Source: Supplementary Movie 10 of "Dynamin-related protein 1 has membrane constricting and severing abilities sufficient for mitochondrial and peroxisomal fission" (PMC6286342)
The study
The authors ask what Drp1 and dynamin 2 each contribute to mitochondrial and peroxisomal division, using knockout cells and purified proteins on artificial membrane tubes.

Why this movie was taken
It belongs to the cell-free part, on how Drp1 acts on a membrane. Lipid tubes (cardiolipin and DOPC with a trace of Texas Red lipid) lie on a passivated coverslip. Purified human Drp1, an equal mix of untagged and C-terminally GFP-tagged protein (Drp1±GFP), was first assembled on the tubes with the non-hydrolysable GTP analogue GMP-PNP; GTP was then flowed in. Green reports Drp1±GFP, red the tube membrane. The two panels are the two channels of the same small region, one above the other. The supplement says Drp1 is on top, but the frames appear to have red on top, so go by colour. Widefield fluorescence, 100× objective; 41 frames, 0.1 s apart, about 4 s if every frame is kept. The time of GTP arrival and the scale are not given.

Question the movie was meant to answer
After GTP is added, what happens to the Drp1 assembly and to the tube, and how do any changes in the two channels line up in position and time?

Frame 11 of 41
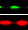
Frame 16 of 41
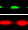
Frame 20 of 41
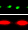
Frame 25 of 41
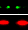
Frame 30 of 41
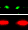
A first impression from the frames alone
Drp1 springs back onto the wide bulge before the membrane recoils, leaving a bare lipid stub. Frames: in frame 18 the coat ends near the tip of the elongated bulge. In frame 19 Drp1 pieces reach clearly farther over that bulge, although the bright lipid edge has hardly moved. In frame 20 that cluster is mostly over or beside the bulge tip, while a faint lipid stub without Drp1 still points into the gap. The main lipid recoil comes at frame 21. By eye the opened gap covers about half of the former coat length, yet the notes measured only about a quarter of the Drp1 lost. Together these suggest that coat material moved sideways or compacted instead of only dissolving in place. Inference: the polymer may store axial strain, or lose its grip and slide, so that the narrowest membrane is bared just before it fails. The notes describe the cluster as carried by the recoil, which does not explain the protein leading the lipid.

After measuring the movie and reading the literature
Drp1's apparent head start is likely camera timing
In one filmed break the Drp1 coat seems to jump back before the membrane does, but landmarks in the two two-colour movies suggest that the green picture was taken about half a frame (0.05 s) after the red one, so the lead and the bare membrane stub cannot be taken as real.

Exposure order is not recorded in the paper, so the main explanation here is an inference, and only one under-coat break (1 of 1) was available to watch.

What the first reader saw is in the file. In the paired panels, Drp1 reaches over the left bulge in frame 19 and is gone from the gap in frame 20, while the bright lipid edge moves most by frame 21 and a faint stub remains in frame 20. The frame 19 advance is about two pixels in faint green but 0.8 near half height.

The two panels probably do not show the same instant. Movie 9 provides the better clock. Before its break, small sideways movements in green match red best half a frame later, with correlation 0.93 and p = 0.025; two overlapping windows agree and a weaker one does not fit. After its break the coated stub flips with its lipid, green ahead by 0.45-0.50 frame. In Movie 10 a separate patch at the other end of the same bulge gives 0.6 frame, with an interval almost reaching zero. Green thus appears to follow red by about 0.05 s in 2 of 2 two-channel movies, firmly in one. The single camera without a described splitter is compatible with this.

Given that delay, the bare stub loses its force: where frame 20 shows lipid without Drp1, frame 19 still has Drp1 and frame 21 has almost no lipid.

The mass argument weakens too. About 25% of displayed green is lost, but the left half keeps about 90% and the right half loses 37%. Clipping makes these rough.

Several measurements go against a pure timing account. No rigid shift fits frames 21-22, when the coat edge has moved about 3.7 pixels and the lipid edge 2.0. Some Movie 10 column pairs give zero or negative lags. Green and red swing back at different times. A green-green control in Movie 9 is itself asymmetric. Relative movement of coat and lipid in this event is therefore likely; whether by slip, folding or neck lipid draining into the bulge is untested, and nothing shows it came before the break.

The paper prints this event in Fig. 7c as a split scaffold, 9 of 35 fissions, and reads it as fission beneath the coat. The nearest precedent for a coat clearing membrane that then fails is AFM of dynamin-amphiphysin, over tens to hundreds of seconds. I score the claimed lead as chiefly a timing artefact.

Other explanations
1) Real spring-back that bares, then breaks, the neck (first reader): about 5%. FOR: same-frame profiles in 1 of 1 event. AGAINST: timing landmarks; green over the future stub in f19; left coat loses only about 10%. Tests needed and not possible here: simultaneous imaging, more events, GTPase-dead mutant.

2) Real slip, compaction or folding of the left coat during or after the break, without a proven lead: about 15%. FOR: 3.7 against 2.0 px by f22; different vertical return times; later the cluster centroid moves from about 7.3 (f27) to 3.8 (f36) with the bead edge at 7.4-7.6. AGAINST: one event, clipped data, and a swinging or folding tip would look the same. It can coexist with the lag.

3) Drp1 only dissolving in place: about 3%. Displayed loss is 25%, mostly right side, but the left cluster clearly moves.

4) Noise or threshold alone: about 2%. The faint-level jump at f19 is about 11 baseline SD, though threshold choice exaggerates it.

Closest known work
PMC6286342 (source, opened): same event as a split scaffold; no claim that the coat leads.

PMC5780043 (passages read), the nearest known result: by high-speed AFM, GTP makes dynamin-amphiphysin helices move lengthwise and cluster, and membrane constricts and breaks at uncoated regions beside clusters. Same idea of coat withdrawal baring the failing site; differs in protein, in time scale (tens to hundreds of seconds) and in being seen well before the break. What would be left as new is only a sub-0.1 s version for Drp1, which this movie does not establish.

PMC6281616 (passages read): similar templates and camera; channel timing not stated in them. PMC13534707 (passages read): Vps1 constriction and fission; no coat-leads-lipid result in them. PMC6355196 and PMC5576516: abstracts only, related mechanics.

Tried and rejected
Rigid shift of the pre-fission coat with the lipid edge: better at f20 with lag (rms 228 to about 102), fails at f21-22 at all lags.

Movie 10 jitter and right cluster as clocks: correlations near zero; Movie 9 right clusters in x: no positive peak; Movie 9 right side in y: weak, largest at +1 (0.47).

Movie 10 green columns 6-9: lags -0.5 to +0.25 depending on the red partner; these pairs compare different structures.

Movie 9 break as a clock: green looks post-break in f23, red breaks in f24, but intervals are too wide.

Movie 10 vertical swing as a clock: both start near f19-20 but return at different times, so rejected.

Movie 9 fourth jitter window (columns 9-14): lag 1.5 at the search limit with zero-lag correlation of only 0.08; not used.

